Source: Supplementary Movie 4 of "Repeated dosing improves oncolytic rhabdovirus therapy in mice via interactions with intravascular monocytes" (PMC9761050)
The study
The authors inject vesicular stomatitis virus (VSV ∆M51, an attenuated strain) intravenously into mice carrying tumours, as one dose or as two doses 48 h apart. They use intravital microscopy, among other methods, to ask where the virus goes and how host cells behave after each dose.

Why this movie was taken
It looks at immune cells and virus after the second dose. It is a live recording in an anaesthetised BALB/c mouse with a CT-26 colon carcinoma under the skin of the flank, exposed on a skin flap. Blue is virus labelled with Alexa Fluor 647; green is Ly6G, marking neutrophils; red is CD11b, a myeloid marker. The paper defines monocytes as CD11b-positive, Ly6G-negative cells. No separate vessel dye is listed for this movie. After a title card there is a single merged-colour view. Frame interval, duration, exact time after injection and scale are not given; no clock or scale bar is visible in the frames supplied.

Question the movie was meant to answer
After a second virus dose, where is the labelled virus, and how do the CD11b-positive and Ly6G-positive cells behave over time, including relative to each other?

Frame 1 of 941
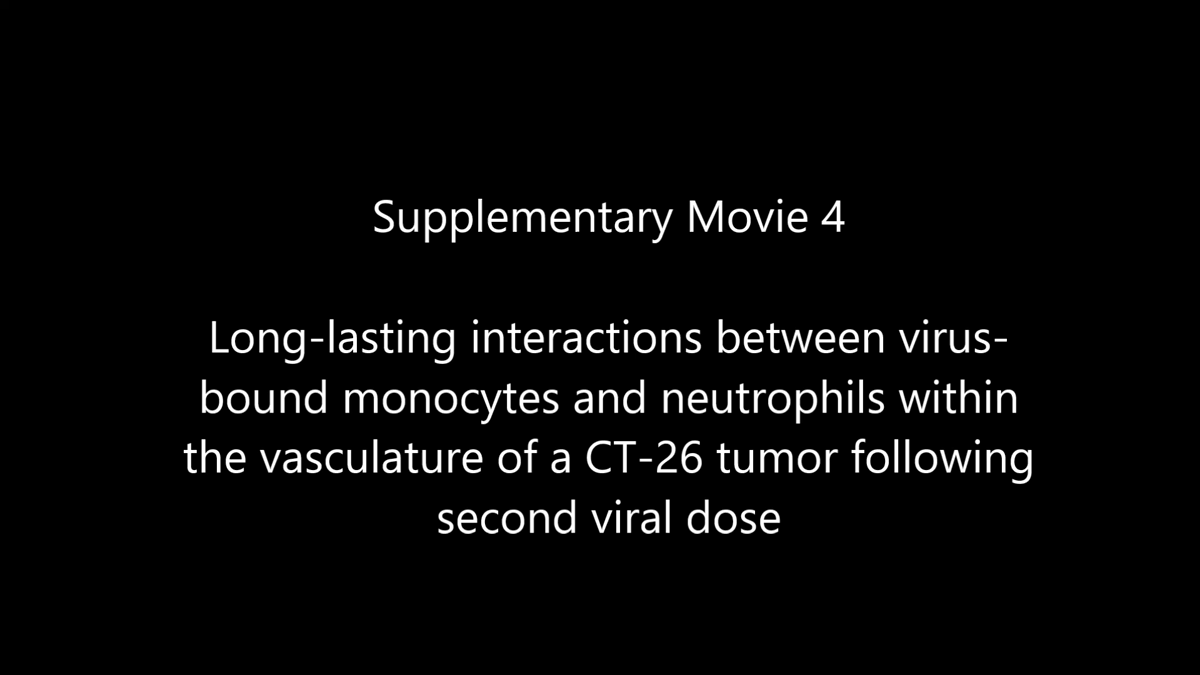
The system is the blood supply of a CT-26 colon carcinoma in a living mouse, where circulating leukocytes meet a second intravenous dose of VSV ∆M51. The mutant matrix protein of this virus cannot block host gene expression effectively, so infected normal cells mount an interferon response that restrains it, while many tumour cells respond poorly. In inflamed vessels generally, activated endothelium captures neutrophils and monocytes through selectins, then integrins, including CD11b/CD18, hold them so that they can crawl or leave the vessel. A first dose 48 h earlier has probably primed both leukocytes and endothelium, and early antibody or complement could help phagocytes bind the incoming particles.

Neutrophils carry Ly6G and normally CD11b too, so monocytes must be recognised as CD11b-positive cells lacking Ly6G. The Alexa Fluor 647 label follows input virus; it cannot show infection or replication, and dye may outlast intact particles inside a phagocyte.

No tissue is visible yet: this frame is a title card, so the state of the cells is unknown. Its statement that virus-bound monocytes and neutrophils interact for long periods inside vessels is the authors' reading. Testing it requires virus that travels with a monocyte and contacts that outlast chance passing; without a vessel dye, intravascular position must be inferred.

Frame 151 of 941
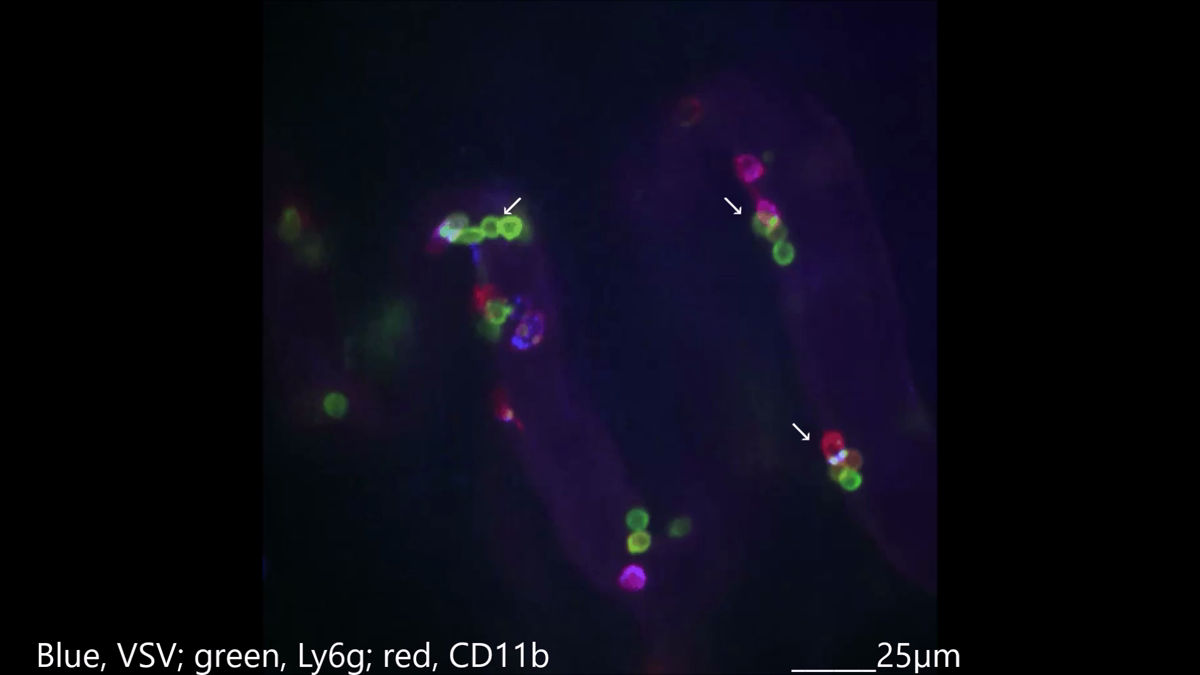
CD11b-positive, Ly6G-negative cells, monocytes by the paper's definition, now sit with neutrophils in small clusters along tumour vessel walls, and several carry VSV label. A faint haze, probably unbound antibody and perhaps virus in plasma, outlines two neighbouring limbs, roughly 28 and 33 µm wide, apparently of one winding vessel. This improves on my earlier caution: the lumen can be partly traced, and most clusters lie at its margin, although one optical plane cannot prove that every cell is inside.

In the arrowed groups, a CD11b-positive cell meets one or more Ly6G-ringed neutrophils, often strung in a row. Such rows suggest that a wall-anchored cell holds its neighbours against flow, perhaps through selectin-PSGL-1 or integrin bonds, with platelets as a possible bridge. Virus appears as spots or as signal over whole cells, and bright spots lie where cells touch in the lower cluster on the wider limb. Opsonised virus on phagocytes could explain this, but whether it is surface-bound or ingested is unresolved.

This first tissue view establishes contact, not its duration.

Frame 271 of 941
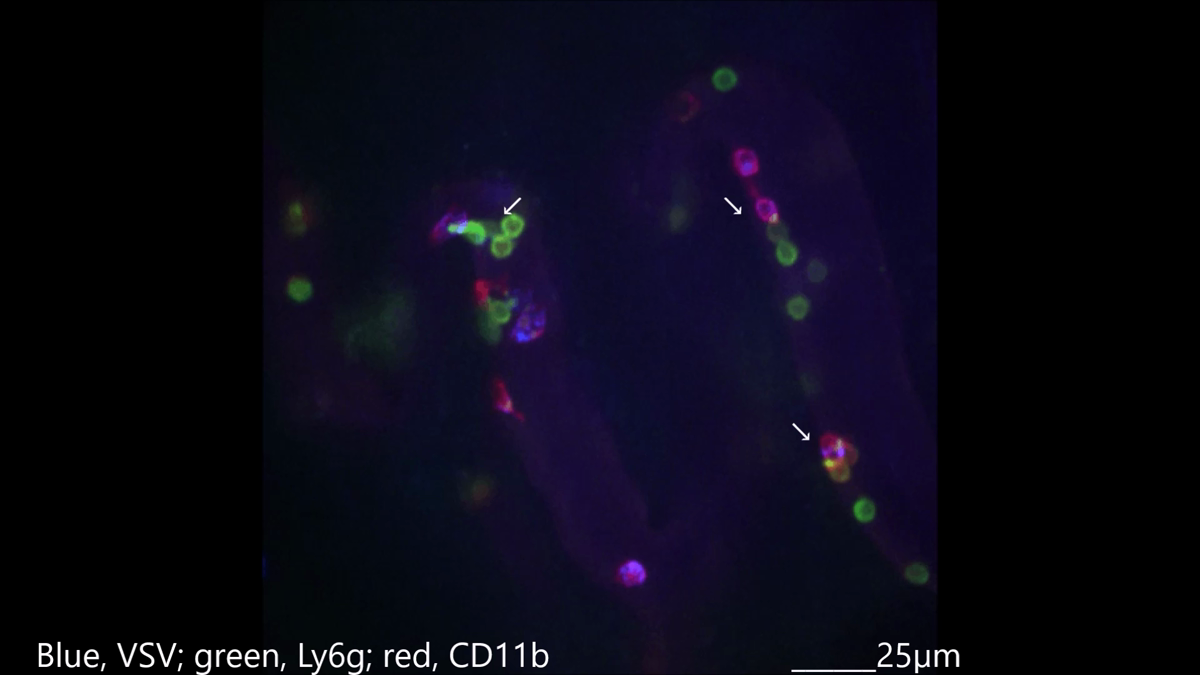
CD11b-positive cells carrying VSV act as the fixed part of these clusters, while some of the neutrophils come and go. Both virus-labelled cells in the upper group of the wider limb, and the lone one at the bend below the narrower limb, keep their places along the wall. This strengthens the anchor idea, probably through firm integrin adhesion.

Released neutrophils travel on to other anchors. In the narrower limb, one drops out of the upper cluster's row and apparently moves from group to group down the wall; it, or one like it, then touches the lone virus-labelled cell and passes the bend. The pair first seen beside that cell also leaves. In the wider limb, a neutrophil of the upper group slips past its neighbours and detaches, and the lower cluster's end neutrophil separates by the end. Weak, reversible bonds under flow, such as selectin-PSGL-1, would allow this turnover.

In the lower cluster, contact otherwise persists, and virus and Ly6G spots rearrange over the CD11b-positive cell. It may be taking up virus or neutrophil membrane, but overlapping cells would look similar. A virus-label streak curves once around the narrower limb's bend, so label still circulates. Without a clock, contact times remain relative.

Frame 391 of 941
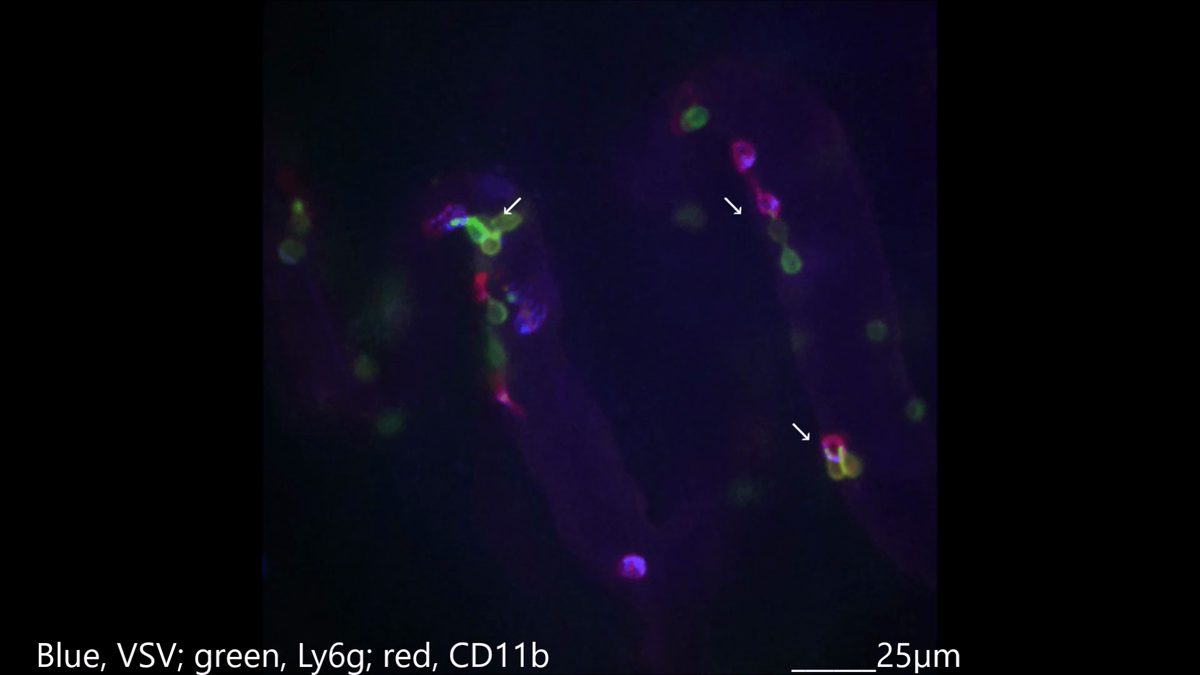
Two kinds of neutrophil contact now separate: brief docking and lasting attachment. In the narrower limb's upper cluster, the same neutrophils apparently stay beside the virus-labelled CD11b-positive cell throughout, one flattening against its neighbours. Below them, a neutrophil lengthens along the wall until it reaches a spindle-shaped CD11b-positive cell, probably by integrin-based crawling or spreading.

In the wider limb, one anchor's lost neutrophil becomes another's partner: the cell released from the upper group drifts down the wall, reaches the lower cluster, shifts around the virus-bearing cell and settles beside another neutrophil, while the one that had separated moves on. Such replacement suits an adhesive anchor capturing passing cells. In the upper group, the end neutrophil becomes teardrop-shaped yet holds on, as expected of a membrane tether under flow.

The lone virus-labelled cell gains a neutrophil only briefly, so carrying virus is not enough to secure lasting contact. That neutrophil's CD11b and Ly6G images separate while it moves, probably because the channels are taken in turn, so such side-by-side spots need not be two cells. Virus label traces the wider limb's bend as a brief curved streak, and again later, probably material still circulating.

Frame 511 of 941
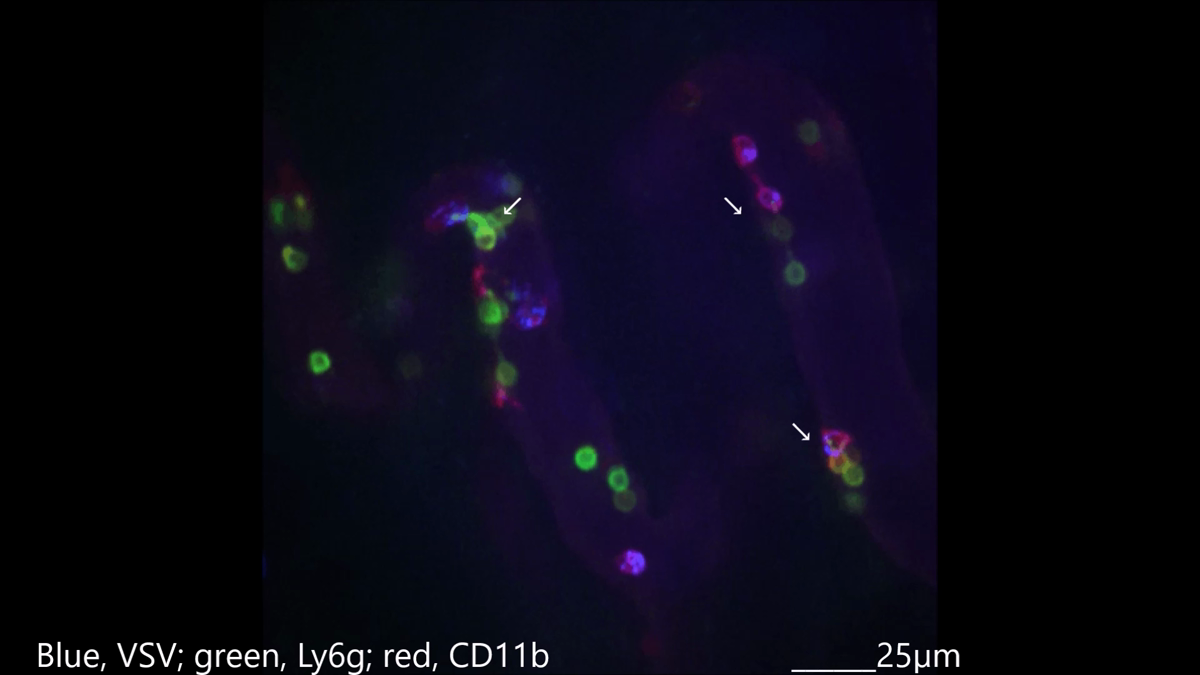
Neutrophils in this winding tumour vessel now show capture, rolling and arrest as separate behaviours. In the narrower limb, several rounded neutrophils move stepwise down the wall opposite the cluster, consistent with selectin-mediated rolling, and pass a virus-labelled CD11b-positive patch; most do not stop, but one halts just upstream of it for several successive images before rolling on. In the next limb upstream, a neutrophil arrives and halts with no obvious virus-bearing partner, so activated endothelium alone may be enough to arrest cells.

The neutrophil near the spindle-shaped cell rounds up, leaving a strand roughly 7-9 µm long toward its upstream neighbour. I favoured crawling or spreading earlier; flow drawing the cell downstream on a membrane tether now seems at least as likely. The end neutrophil of the wider limb's upper group likewise drifts slightly while still held by a strand.

Below it, the virus-bearing cell stays put as its neutrophils string out downstream, and a further one appears at the tail. A passing neutrophil lands on the CD11b-positive cell, slides along the group and leaves, so this anchor catches more cells than it keeps. Brief virus-label streaks, one curving along the wider limb's bend, suggest fast-moving label still in circulation.

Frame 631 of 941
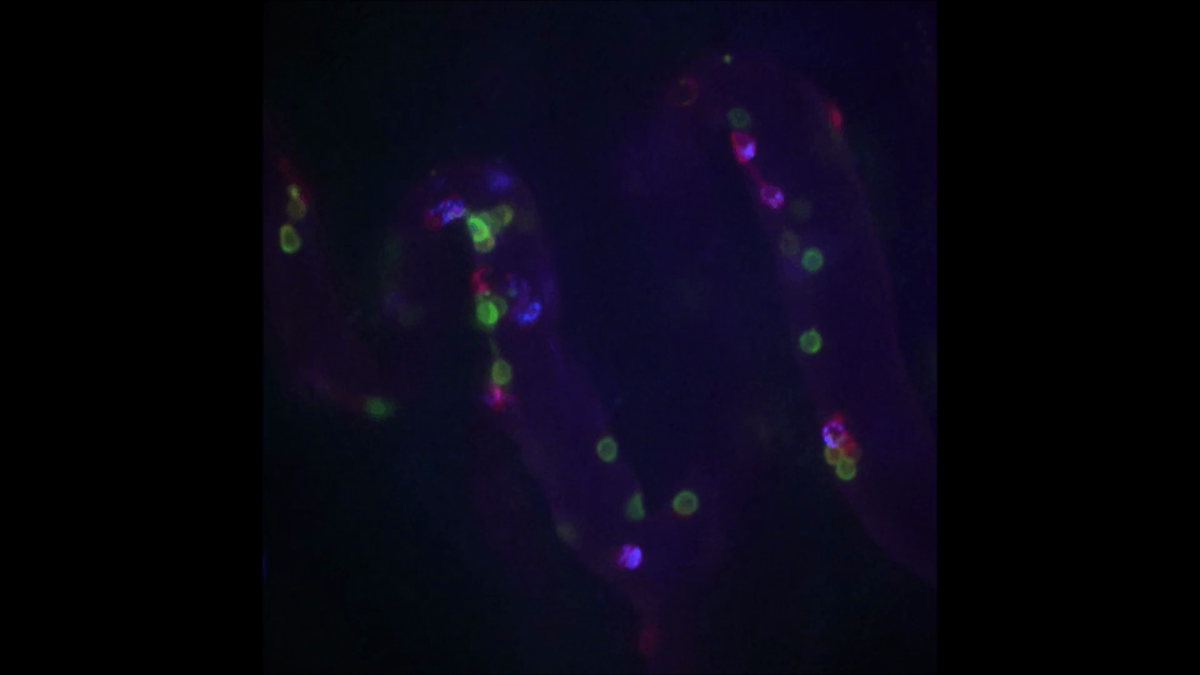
Rolling and firm adhesion run side by side here. Rounded neutrophils keep descending the narrower limb's wall in successive groups. The first group passes close to the lone virus-labelled cell, rounds the bend and leaves, so this cell again holds none of them. Meanwhile, neutrophils in the upper cluster persist beside their virus-bearing neighbour, and the one on the thin strand barely moves, showing a durable tether.

Other bonds fail. The lower cluster in the wider limb loses its trailing neutrophil but keeps two against the virus-bearing anchor. In the group above, the end neutrophil inches away from its neighbour, then breaks free late and travels downstream, as a lengthening tether that finally gives way would allow. About the same time, another neutrophil moves along both virus-labelled cells of that group without stopping.

My example of arrest on endothelium alone was only temporary: that neutrophil inches along, stops, then leaves its position. Nearby, a CD11b-positive, Ly6G-negative cell without obvious virus label travels past, with no Ly6G partner in any of several successive images, so monocytes also circulate without settling.

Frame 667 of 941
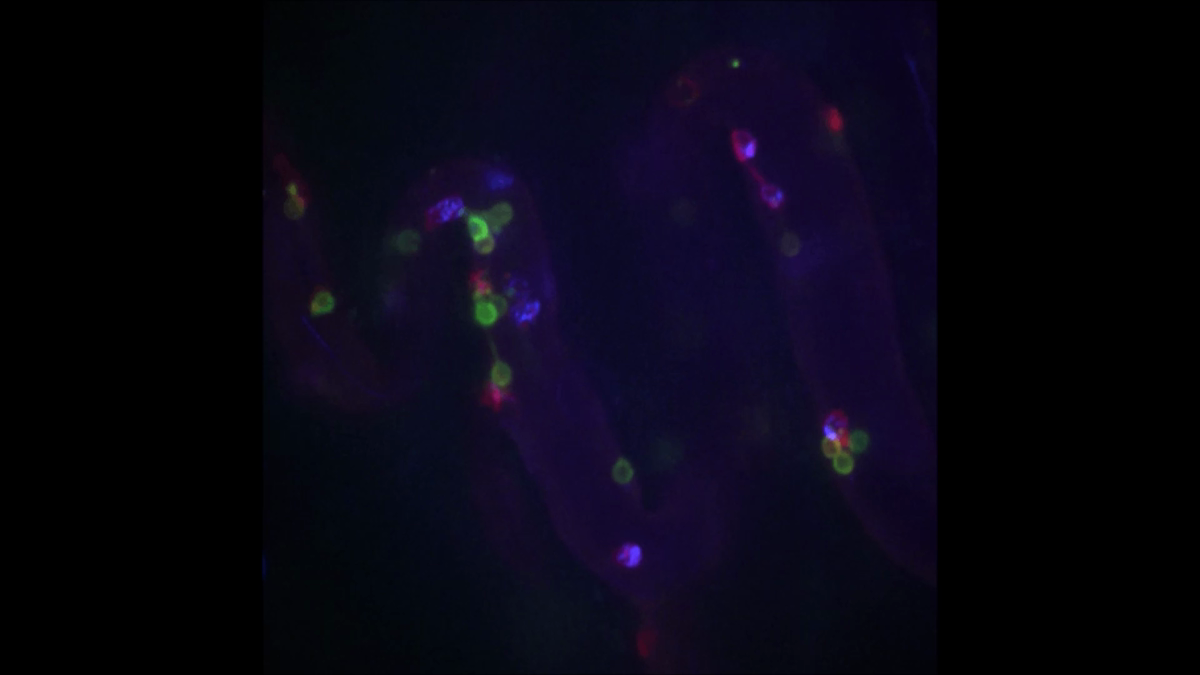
A virus-bearing cluster now slows neutrophils as they arrive, but keeps only some of them. In the wider limb, the neutrophil just released from the upper group reaches the lower cluster and moves on. Two more follow, their steps between images shortening from about 17 to 10 µm as they close in, and touch opposite sides of the CD11b-positive cells; one is soon gone, while the other edges along the flank at about 4 µm per image, still beside them at the end. Selectin-PSGL-1 bonds between leukocytes could brake them this way, although disturbed flow around the cluster might contribute.

In the narrower limb, one rolling neutrophil stops on the inner wall before the bend with no virus-labelled partner in contact, while the pointed cell ahead of it lets go and appears to be carried around the bend, where it fades out of focus. Another neutrophil in the next limb upstream holds, stretches on a pointed end, then releases and rolls downstream. Virus-labelled cells and their long-standing neighbours stay put, so capture is frequent but firm adhesion selective.

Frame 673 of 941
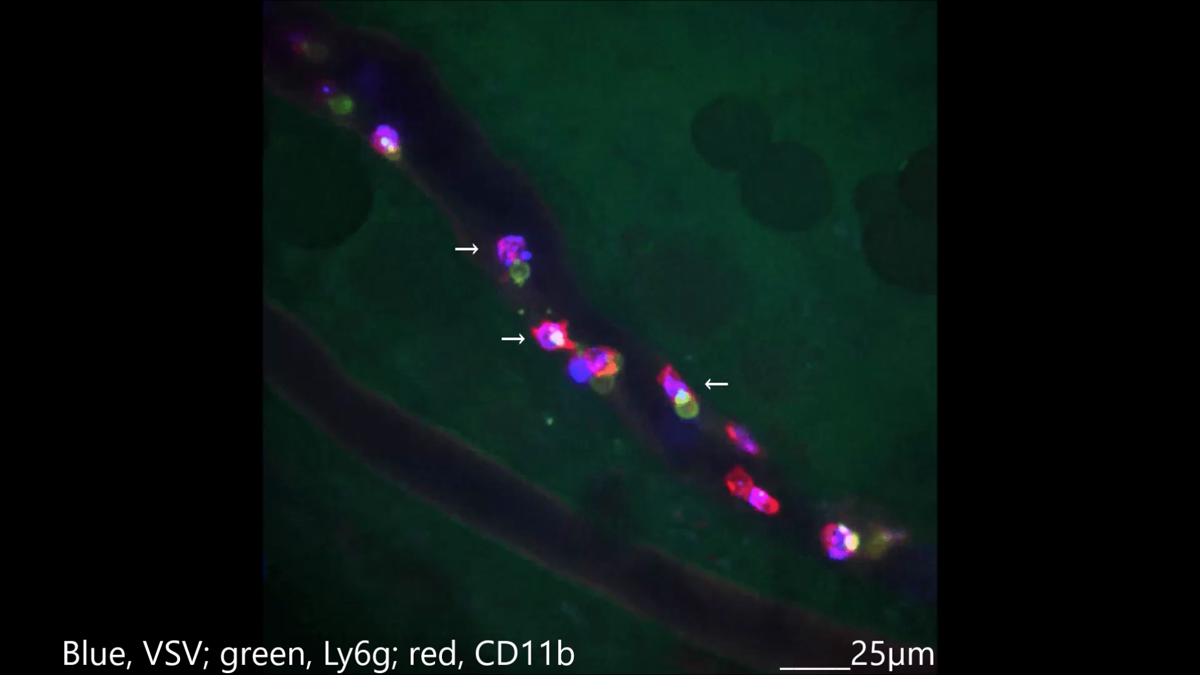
The recording moves to a different vessel field, so nothing here continues from the earlier clusters, yet the same arrangement recurs: virus-labelled CD11b-positive cells line a vessel whose lumen tapers from roughly 30 to about 20 µm or less, and several touch neutrophils. The lumen stands out dark against the tissue, which strengthens the intravascular reading. The tissue's diffuse signal in the Ly6G channel is probably autofluorescence or leaked antibody, and the round dark voids may be adipocytes.

Nearly all the bright CD11b-positive cells carry virus, but the elongated ones farther along lack an obvious neutrophil, so virus binding again does not guarantee pairing. In the arrowed groups the neutrophils lie on the same side of their partners, presumably downstream. In the arrowed cells, virus, CD11b and Ly6G signals overlap in compact spots, most clearly at one neutrophil contact. Shared virus, transferred neutrophil membrane or stacked cells could explain this.

The neighbouring vessel holds no visible adherent leukocytes; local endothelium, perhaps venule versus arteriole, or a different supply of leukocytes could explain that. Contact duration here is still unknown.

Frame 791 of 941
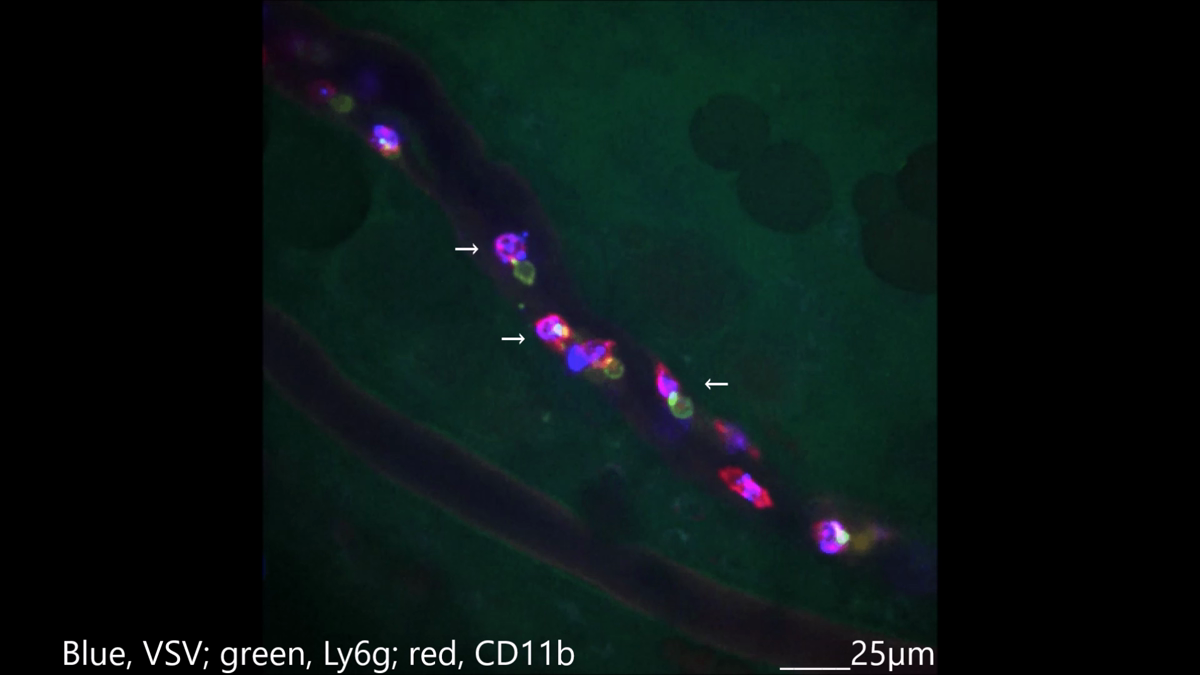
Contacts between neutrophils and virus-labelled CD11b-positive cells are lasting in this vessel too: all three arrowed groups hold together throughout, although elapsed time is unknown. The neutrophils change outline but stay on the same side of their partners, as firm adhesion or durable tethers under flow would allow. Blood is still moving past them: an elongated Ly6G-positive cell and more than one virus-label streak appear in the lumen and are gone by the next image, and a faint CD11b smear passes later. These pairs are therefore resisting flow rather than sitting in a stalled vessel. The neighbouring vessel also carries a virus streak, so its lack of adherent leukocytes is not due to blocked flow.

The anchors remodel without leaving. The middle arrowed cell draws in its spiky protrusions, probably through actomyosin contraction, while the one in the right-hand group narrows along the wall. Farther downstream, what looked like two adjoining CD11b-positive bodies becomes one spindle around virus label, so they may have been one cell; overlap is also possible.

Compact spots sharing Ly6G and virus signal persist, which excludes chance passing but not stacked cells.

